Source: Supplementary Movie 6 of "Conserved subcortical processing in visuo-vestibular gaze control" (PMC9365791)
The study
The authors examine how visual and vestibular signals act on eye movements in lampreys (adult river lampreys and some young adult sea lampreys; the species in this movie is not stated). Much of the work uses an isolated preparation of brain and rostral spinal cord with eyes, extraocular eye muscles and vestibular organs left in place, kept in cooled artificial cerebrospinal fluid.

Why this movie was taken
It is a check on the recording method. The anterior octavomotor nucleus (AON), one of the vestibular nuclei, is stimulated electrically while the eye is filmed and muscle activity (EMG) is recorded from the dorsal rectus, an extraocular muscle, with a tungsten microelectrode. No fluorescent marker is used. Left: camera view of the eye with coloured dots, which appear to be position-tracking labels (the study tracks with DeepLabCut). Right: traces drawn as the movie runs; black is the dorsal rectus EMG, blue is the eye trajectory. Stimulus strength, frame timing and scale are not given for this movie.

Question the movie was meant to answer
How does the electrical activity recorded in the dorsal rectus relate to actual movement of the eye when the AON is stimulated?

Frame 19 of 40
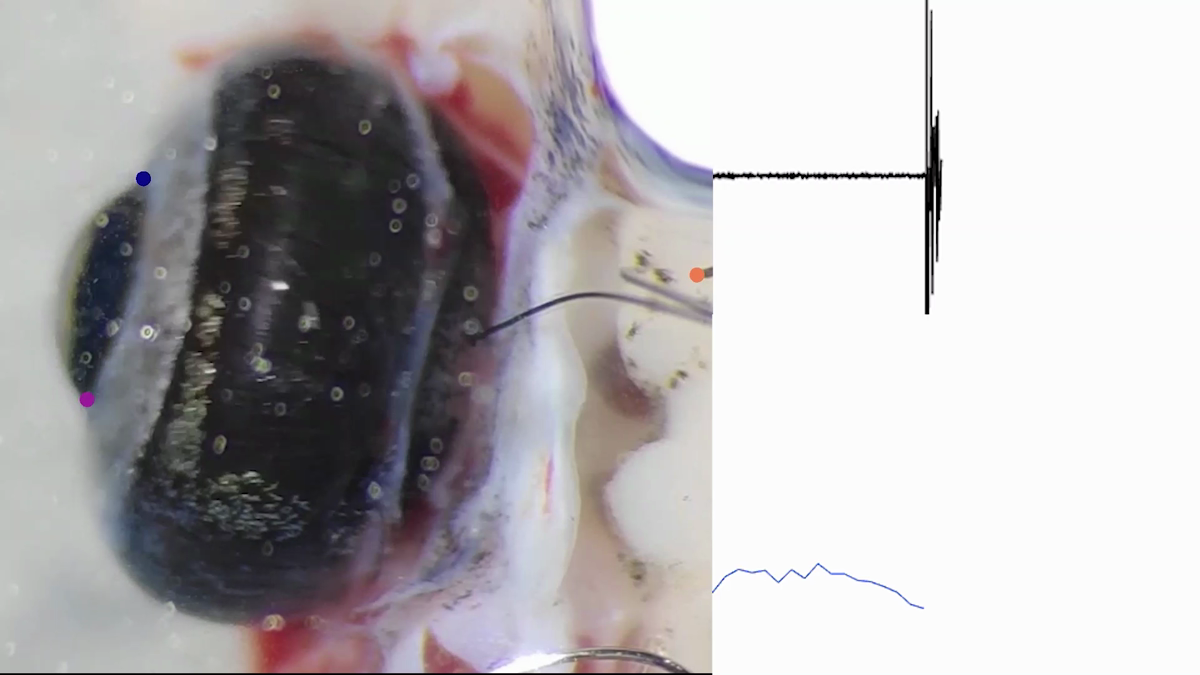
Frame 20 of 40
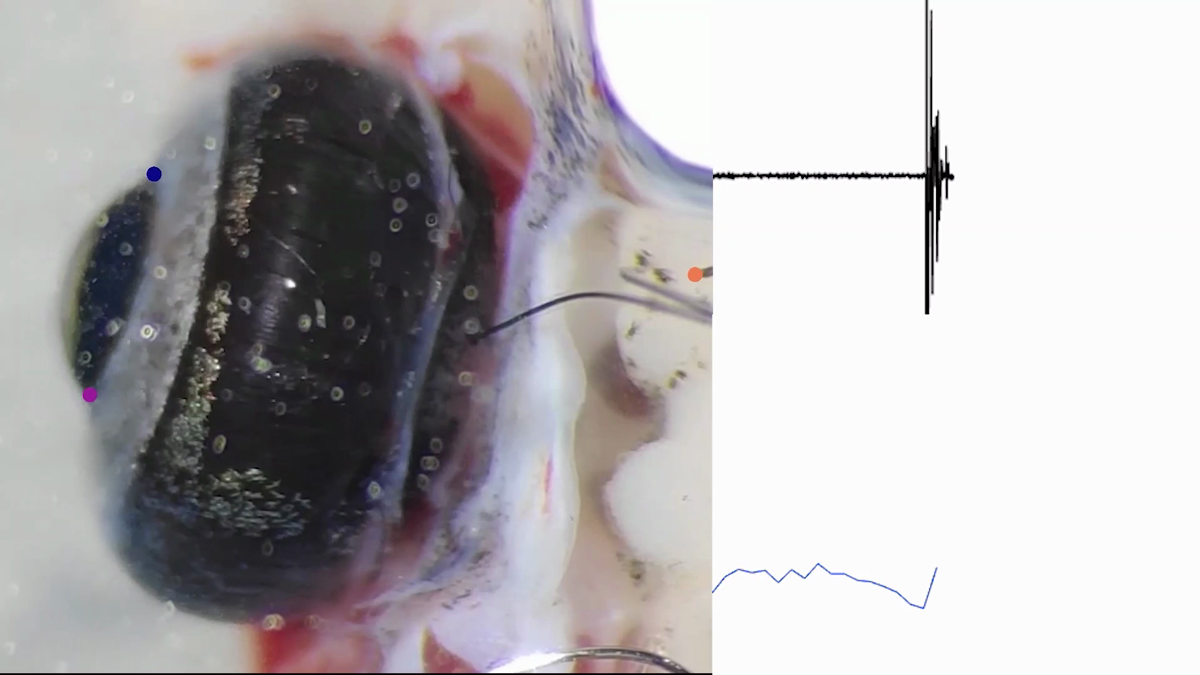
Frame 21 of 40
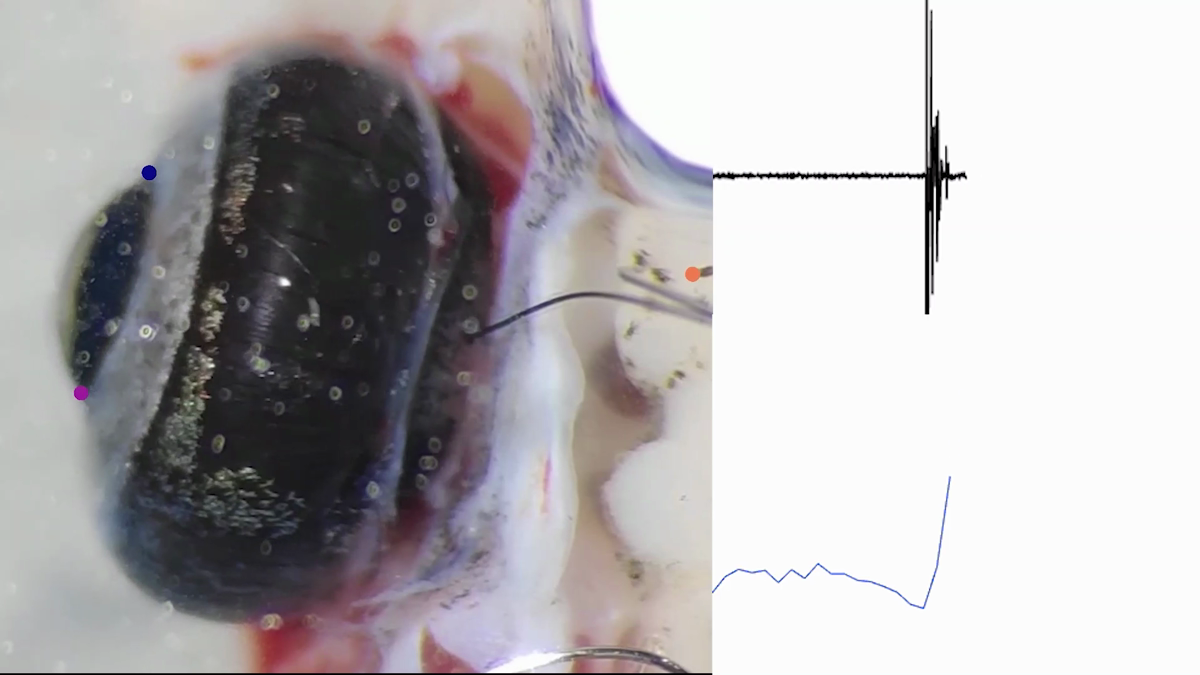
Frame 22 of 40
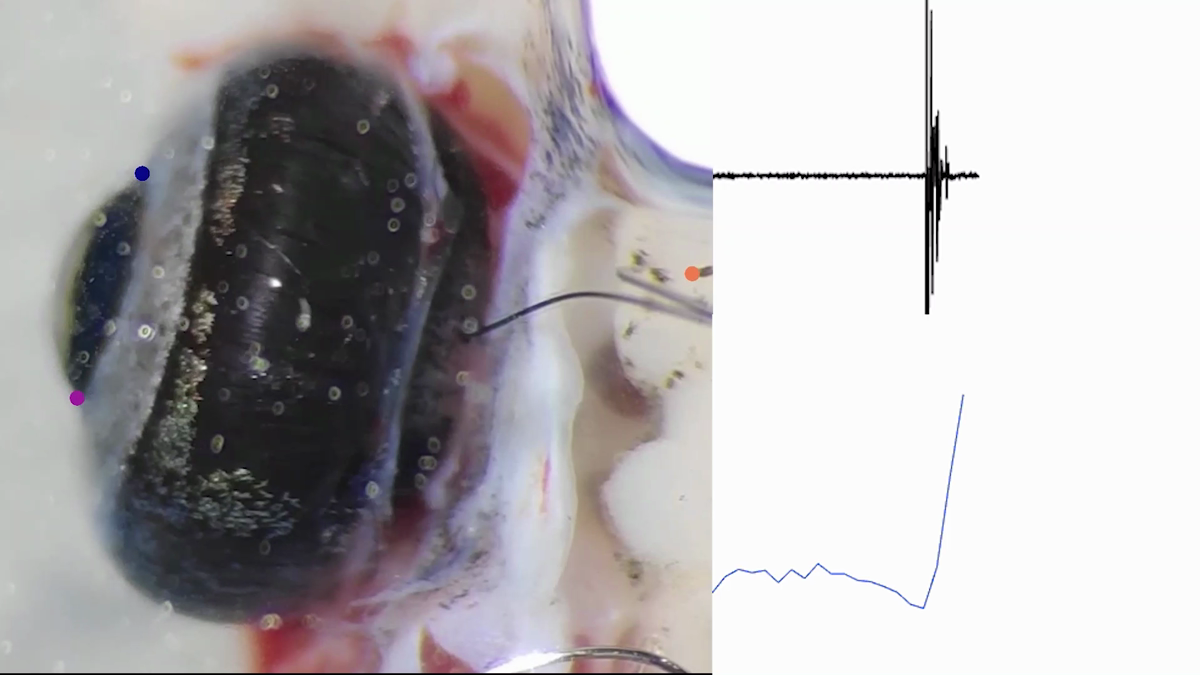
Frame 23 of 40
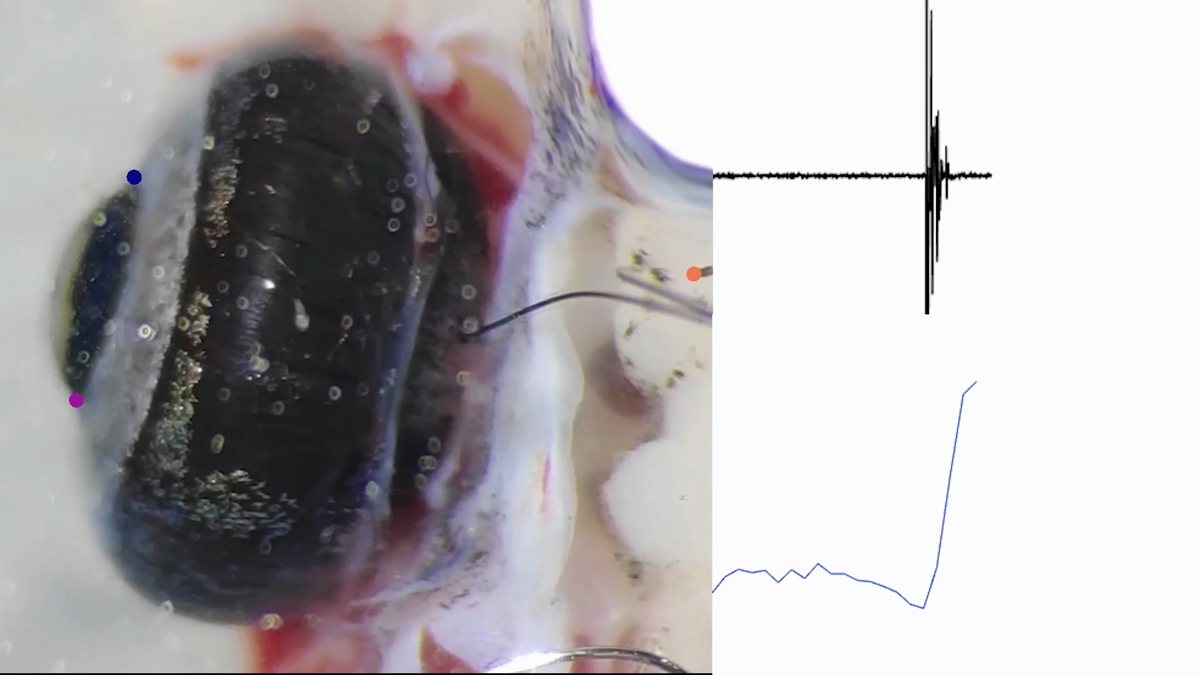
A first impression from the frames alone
The eye turns about two axes with different timing, so the outward and return paths differ. Both pupil-edge labels move toward the head, and both also shift along the globe's long axis in the same direction. The notes did not describe this second component. The headward shift of the upper label is largest at frame 20. Its long-axis shift is largest at about frames 21-22 and is undone by about frame 24. The upper label goes further headward than the lower one, and both front-edge labels slide the same way along the axis. Together these fit a real turn of the globe about the line of sight of the camera, added to the rolling of its visible surface toward the head. The position therefore follows a small loop. In established anatomy, several extraocular muscles with different pulling directions act on the lamprey eye. One possible inference is that AON stimulation recruits a second muscle with a later or slower force. The other is that a single off-centre pull meets uneven orbital damping. Either way, a single-distance trace discards this component.

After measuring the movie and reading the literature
Stimulated lamprey eye swivels as well as shifts
In the one filmed response, a single shock to a lamprey's balance centre moved the eye toward the head and also swivelled it by about 2.5 degrees, slightly out of step, so it returned along a different path that the published one-direction trace does not show.

What cannot be tested comes first: this movie holds one stimulus, one camera and one recorded muscle, and none of the three other movies opened shows AON stimulation. The cause of the movement is therefore inference.

In that single response (1 of 1), the lamprey eye does more than shift toward the head. Thirty-eight pigment points without labels, corrected for drift, move headward by 24 px at frame 20, and the globe turns in the picture plane by about 2.3-2.8 degrees. Its front goes up while its back goes down, so this is a turn. The first reader described the labels correctly.

The two motions are out of step. At the same headward position the mean turn is 0.84 degrees going out and 2.07 returning. Part of that gap may be false: in simulation, a row-by-row shutter creates such a loop in one of the two turn estimates. The other estimate, almost immune, still gives 1.12 against 1.69, and 0 of 400 resamples removed the difference. A rigid eye turning about one axis gives at most 0.11 there. The loop is small, since one pattern holds 96% of the variance.

Some measurements go against the proposed story. On the late return, frames 23-24, the immune estimate falls below its level at the peak, so a turn that simply lags is not shown. How much of the headward motion is rolling and how much is bulk shift depends on the assumed globe size, and the outline does move 5-9 px. 'Two axes' is less secure than 'a turn plus a headward motion, out of step'.

The likeliest cause, about 60%, is several muscles pulling together. The same group reports that stimulating larvae in many cases activated antagonistic muscles and added translation toward the cartilage (PMC10640995). The main rival, about 33%, is one off-axis muscle in a compliant orbit, and nothing here decides between them. A later second muscle is one untested version.

The source plots X displacement only (Supplementary Fig. 1c). Its panel e shows the upper label slightly raised, without comment. Figs 1 and 7 add nothing on this movement. The drawn blue trace matches the upper label smoothed over three frames and shown two frames late (r = 0.997), so its timing should not be read directly.

What is left as new is a turn of about 2.5 degrees and a small loop in one trial. It narrows what one axis and one muscle can report, a limit a reviewer also raised, without undermining EMG as an indirect measure.

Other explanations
1. One off-axis dorsal rectus in a compliant orbit, with bulk shift and rotation relaxing at different speeds. For: needs no second muscle; about 4 px of headward residual at f26 decays slowly; bulk shift is present. Against: nothing decisive. About 33%.
2. A rigid single oblique axis. Against: dv/dx loop 0.58 deg against at most 0.11 simulated. About 3%.
3. Rolling shutter, blur or compression makes the loop. For: simulated shutter creates a false -du/dy loop of 0.66-1.32 deg; f19 is blurred; shutter type is unknown. Against: dv/dx is nearly immune in simulation and still loops; f21 exceeds f20 without using f19. About 5% for the entire loop; quite possibly part of the larger figure. It cannot make the turn itself at f20-22.
4. Label jitter. Against: 38 unlabelled points show the turn. Under 1%.
5. Drift. It reaches about 5.6 px over the movie but was subtracted and cannot move front and back oppositely. Under 1%.

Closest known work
Nearest, opened by passages: PMC10640995. Same: AON stimulation with eye video in lamprey; in many cases antagonistic muscles were activated and movements were not purely rotational, with translation toward the cartilage; late-metamorphic to adult animals made one rapid movement per pulse. Differs: the translation statement concerns larvae and gives no second rotation, time courses or out-and-back comparison. Left as new: an about 2.5 deg in-plane turn and a small loop, in one trial.

PMC9365791 (source, opened): same experiment, X only.

Abstracts only: PMC8010913, human microsaccades have a torsional component that is usually not recorded; different animal and cause. PMC6330331, curved human saccades; voluntary movement. PMC5786448, ocular torsion to electrical vestibular stimulation in humans; no nucleus stimulation.

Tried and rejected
Rejected: label jitter and drift; template choice; a rigid single axis; pure bulk translation.
Tried and weakened my own reading: the shutter simulation shows the larger loop figure can be partly false; the late-return dv/dx ratio falls below the outward peak; the dome fit does not cleanly separate roll from bulk shift.
Could not be run: repeat trials, other-muscle EMG, second view, shutter type of the camera.

